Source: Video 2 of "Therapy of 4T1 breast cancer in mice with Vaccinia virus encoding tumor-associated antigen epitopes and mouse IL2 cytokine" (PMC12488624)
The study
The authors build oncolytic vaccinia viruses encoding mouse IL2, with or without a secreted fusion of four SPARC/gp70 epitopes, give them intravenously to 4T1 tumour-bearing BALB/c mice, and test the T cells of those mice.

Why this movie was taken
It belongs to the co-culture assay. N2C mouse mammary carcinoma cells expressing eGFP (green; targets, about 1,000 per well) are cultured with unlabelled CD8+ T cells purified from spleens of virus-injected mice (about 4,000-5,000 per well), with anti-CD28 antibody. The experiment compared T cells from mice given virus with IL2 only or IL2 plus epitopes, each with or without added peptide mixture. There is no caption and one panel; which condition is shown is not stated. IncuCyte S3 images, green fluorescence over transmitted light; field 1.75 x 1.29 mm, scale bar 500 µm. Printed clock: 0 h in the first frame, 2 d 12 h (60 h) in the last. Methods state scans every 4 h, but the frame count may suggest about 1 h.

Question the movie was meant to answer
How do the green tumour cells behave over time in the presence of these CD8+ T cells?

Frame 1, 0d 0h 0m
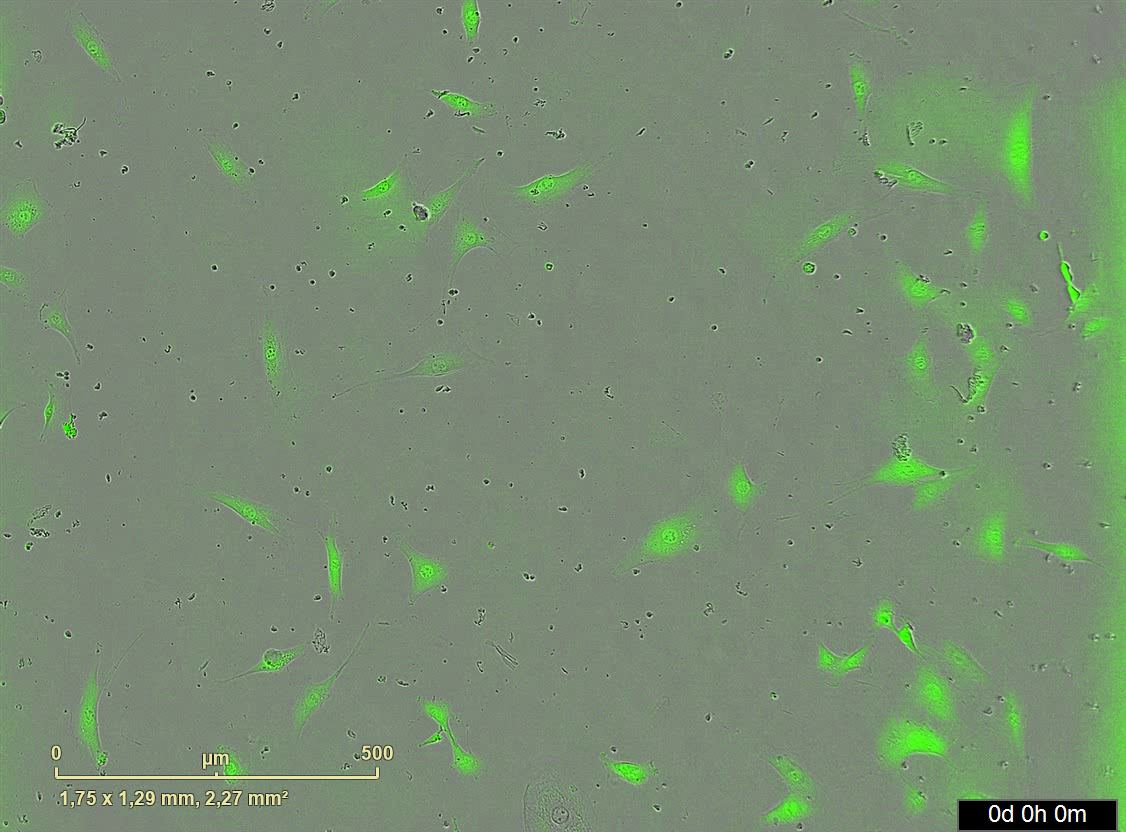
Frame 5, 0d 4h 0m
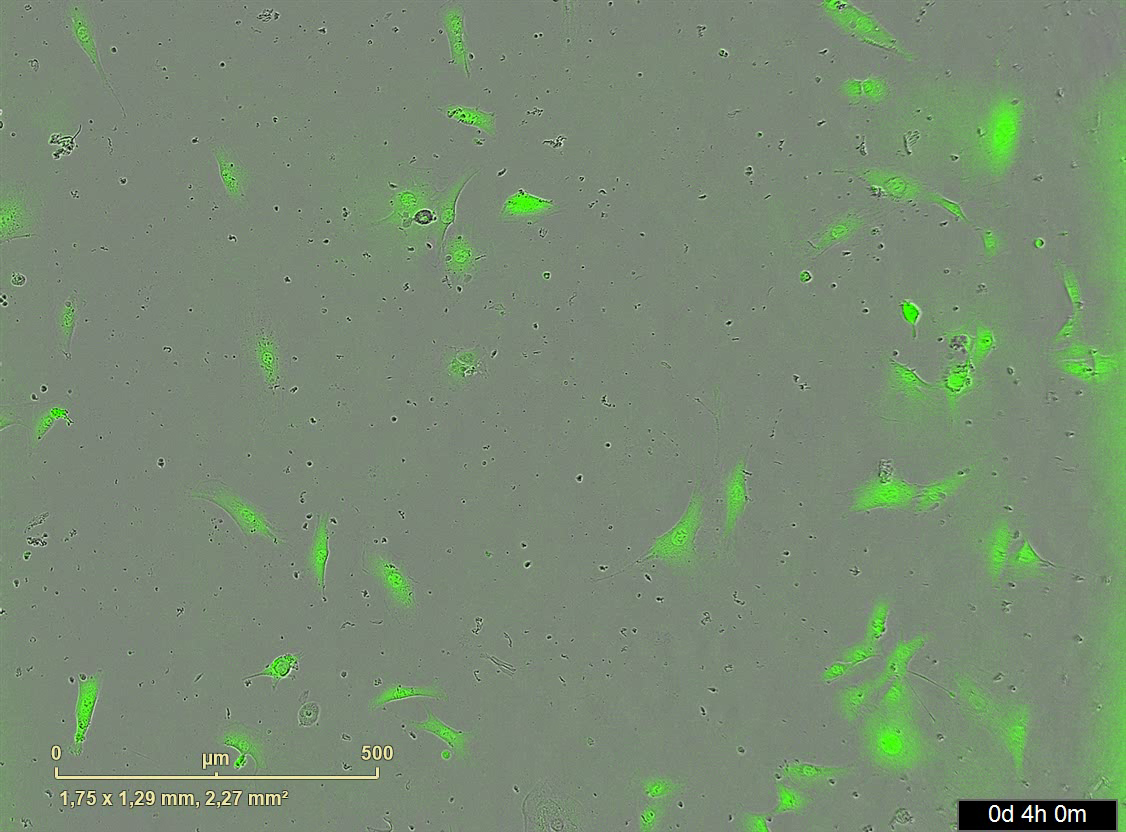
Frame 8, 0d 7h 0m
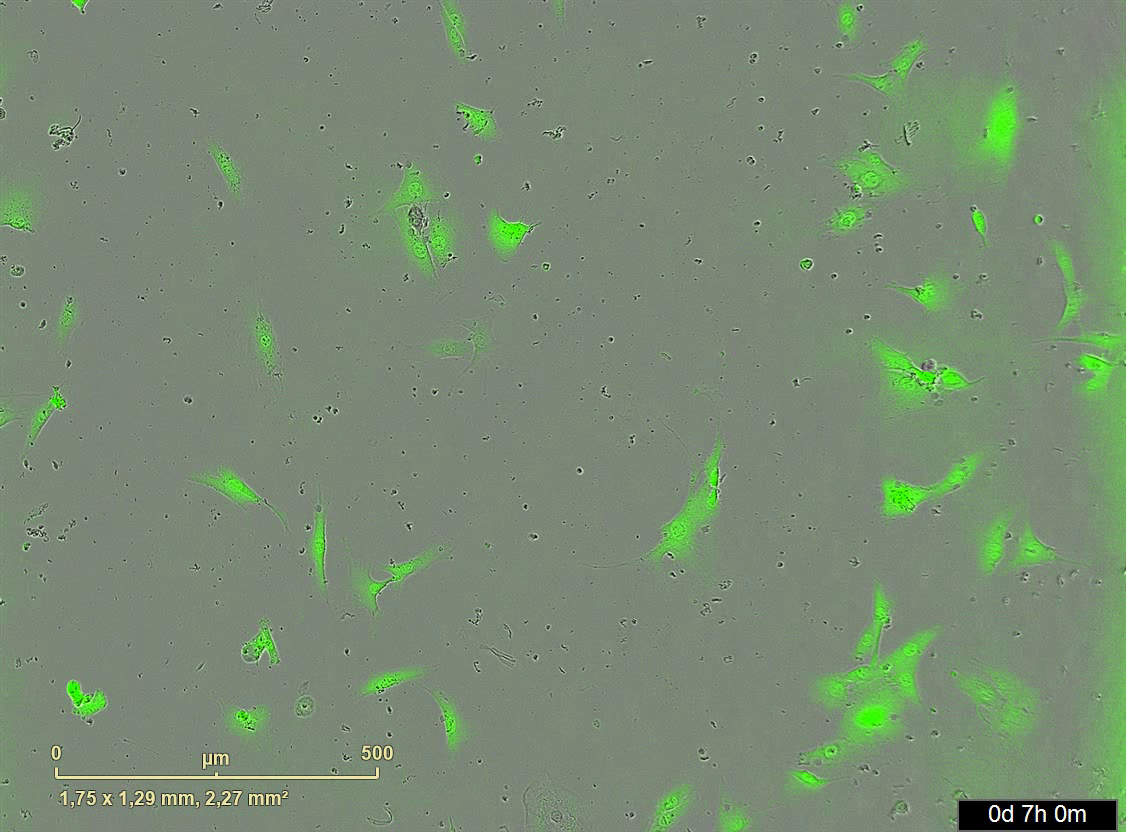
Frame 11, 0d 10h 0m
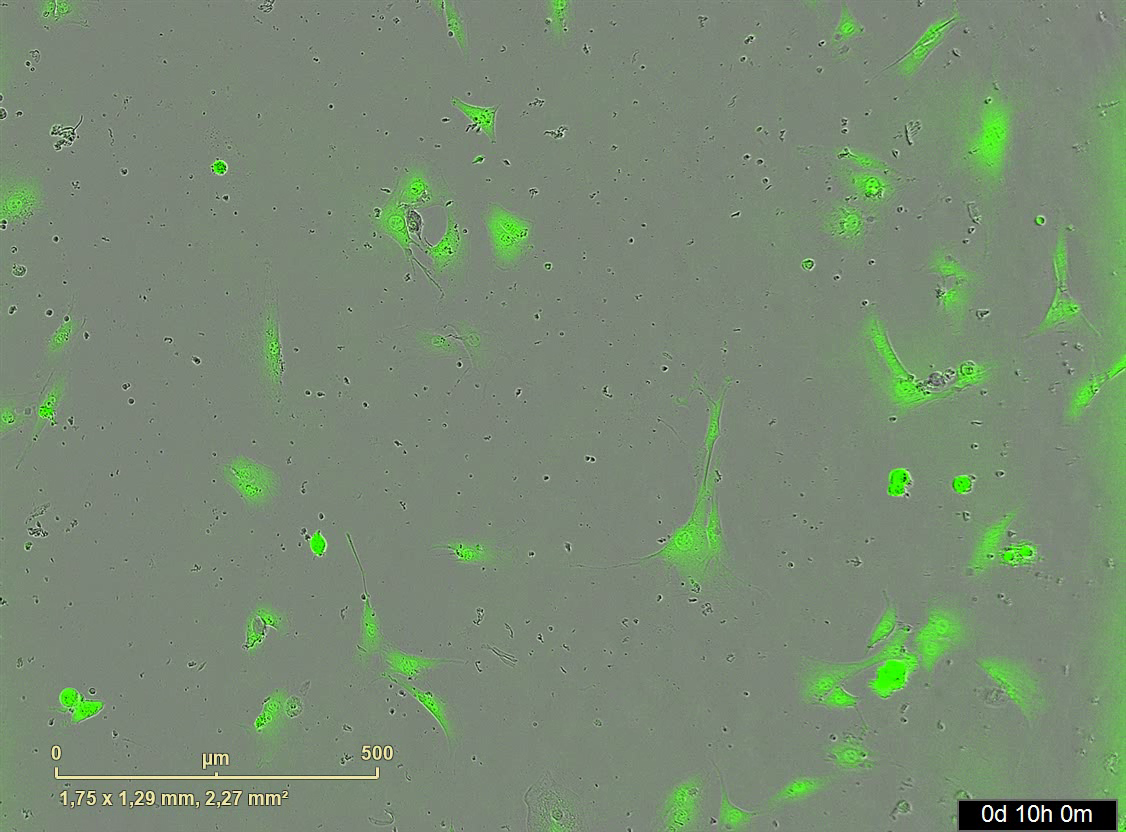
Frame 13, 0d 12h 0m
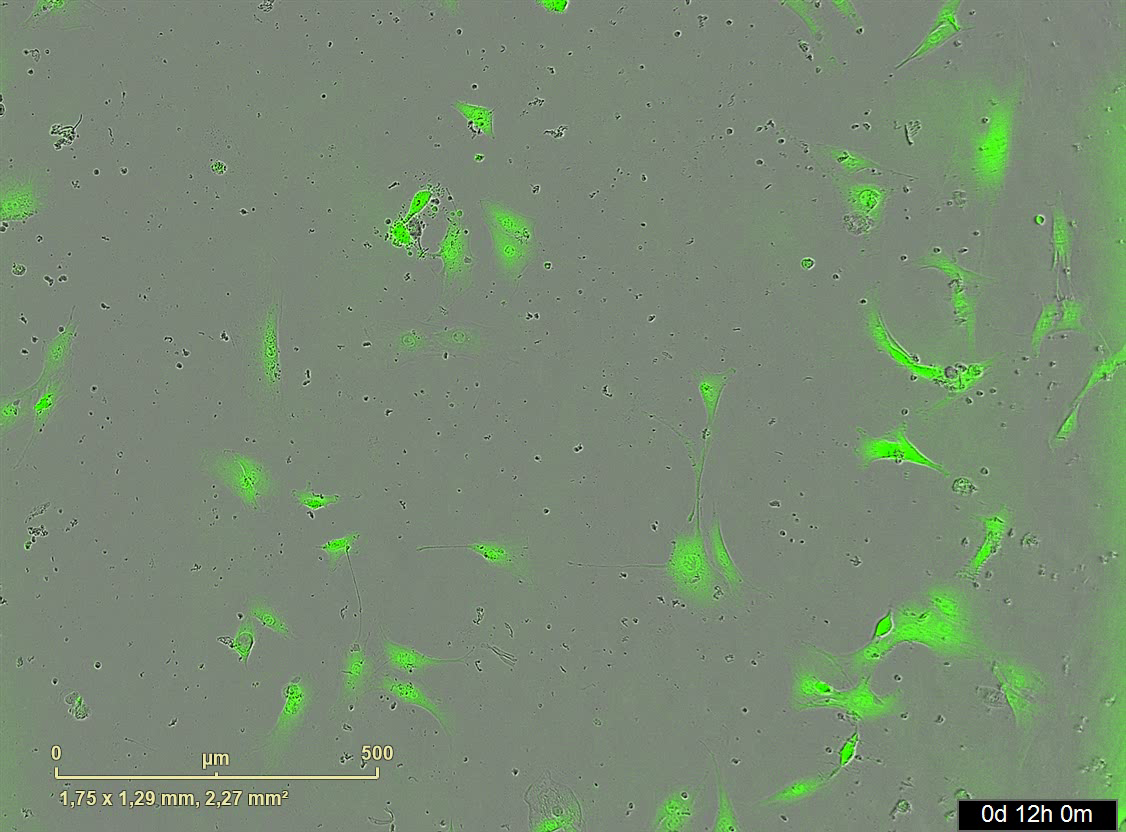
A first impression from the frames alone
A large tumour cell apparently goes the whole recording without dividing or dying while its neighbours do both. Frames: a large, bright, flat cell can be followed with slow drift from the first frame to the last in the contact sheets. It never appears as a rounded mitotic body, although neighbours round, divide or empty around it. It becomes strewn with dark granules from about 39 h and later stretches into a long tail. Established knowledge: large, flat, non-cycling tumour cells can be senescent or polyploid, and T-cell cytokines such as interferon-gamma with TNF can induce tumour senescence. Inference: a growth-arrested but kill-resistant state could help explain slow net growth without strong lysis. It was already large at 0 h, so if arrested it probably arose before T-cell exposure. The notes do not follow this cell.

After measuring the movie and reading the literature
One large tumour cell outlasts its dividing neighbours
Of ten tumour cells viewed hour by hour among killer T cells, one large cell went the whole 60 hours without dividing or visibly dying, but with no stains and no matched control this cannot show that it was senescent or resistant to killing.

What cannot be tested comes first: no nuclear, senescence or cell-cycle marker, no labelled T-cell contact and no matched control movie exist here, so every causal part of the idea stays open.

The observation itself holds. The large flat cell near the middle right at 0 h is the granule-covered cell at 60 h, seen in every hourly frame and tracked with steps of at most 15.5 pixels. It never rounds or splits. Among ten starting cells viewed hourly it is the only one that neither divided, died nor became ambiguous: five divided, three died or disappeared, one rounded with unclear outcome. The ten were not a random sample of the 64 objects detected. Three measured division intervals were 18, 29 and about 30 h. A daughter cell also went about 49 h without rounding, so the target could be the tail of a broad range rather than a separate state.

Growth is weaker evidence. The cell rose from the 80th to about the 97th percentile in area, but area and total green fell after about frame 34 and the area dipped again from frame 55. Hand-centred profiles put the nuclear rim at 6.5-7 pixels early and about 10.5 pixels at 30 h and later, but automatic fits agreed in only six of fifteen later frames. Nuclear enlargement is likely; extra DNA is untested.

'Without dying' is censored. Bodies gather from about frame 37, and from frame 55 the cell contracts, brightens and becomes heavily covered. It may have been about to die.

The proposed meaning therefore cannot be decided. The cell was large when recording began, and others in the same medium kept dividing, so T-cell-imposed arrest is not favoured. One cell cannot explain the well's slow net growth, where divisions and deaths are both seen.

Frames 1, 31 and 61 are Figure 5E j-l: T cells from mice given epitope-plus-IL2 virus, with peptide. The paper plots total green only and no passage found discusses giant or arrested cells. Large flat cells also appear in the no-peptide stills, and the supplement shows IL2 alone slows N2C growth. Video 1 has no comparable single cell.

The nearest opened work shows quiescent tumour cells surviving weeks of T-cell attack (PMC11956947); cytokine-made flat senescent cells (PMC9103004) and survived single T-cell contacts (PMC8410835) are also known. What remains new is one hourly record of one cell. Best explanation: an already enlarged slow or arrested cell, not killed in time.

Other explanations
1) Endoreplication or polyploid giant cell (about 20%, may coexist): hand-centred nuclear profiles widen about 1.5-fold, but 9 of 15 later automatic fits did not return this, flattening can widen a nucleus, and there is no DNA stain.
2) T-cell-cytokine-induced senescence or persister state (about 12%): peptide was present and the cell grew after 0 h; against, it was already large, cells in the same medium divided at hours 21-50, and published cytokine senescence develops over days.
3) Kill resistance (about 8%): bodies sit on it from about 37 h and it remains at 60 h; against, antigen-specific contact is unproven and it contracts from frame 55.
4) Growth slowed by IL2 or medium without contact (about 10%): Fig S5B shows IL2 slows N2C growth, but IL2 was not measured here and other cells divide.
5) Identity swap, a mitosis hidden within one hour, or repeated frames (under 3%).
Percentages overlap.

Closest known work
Nearest opened: PMC11956947 (passages): melanoma cells survive weeks of CTL attack as quiescent, mostly G1-arrested persisters. Same: non-dividing tumour survivors in CTL co-culture. Differs: human line, sequencing, arrest after attack. Left as new here: only one hourly single-cell record in N2C.
PMC9103004 (passages): IFN-gamma+TNF give senescent, flat, enlarged, some polyploid melanoma cells; SA-beta-gal proof, no T-cell co-culture imaging seen in the passages.
PMC5955413 (passages): TNF+IFN-gamma induce senescence in human breast lines including HER2+ ones; N2C comes from neu mice.
PMC8410835 (passages): most single CTL contacts are survived and hits add up, so late survival needs no resistance.
Not opened: PMC10739852 (abstract only; polyploid giant breast cancer cells); PMC11332067 (reference only; quiescent cells resist T cells).

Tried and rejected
Identity swap: rejected by hourly viewing. Automatic lineage of 64 starting objects: 13 tracks reach the end, but tracks swap at mitosis and death (of those viewed, one is a corpse and one an empty spot), so no population fraction is claimed. One further strip (starting (959,659)) swapped identity and is not counted in the ten. Nuclear fits: a check inconsistent, a check failed, a check right by eye in only 6 of 15 later frames; control nuclei fitted too poorly to compare normal cycle growth. Steady cell growth: rejected, area and green both fall after about frame 34. Video 1 patch as repeat: rejected, a colony. Neighbour rounding at frames 38-41 as failed cytokinesis: looks like division, two nuclei or cells by frame 46.

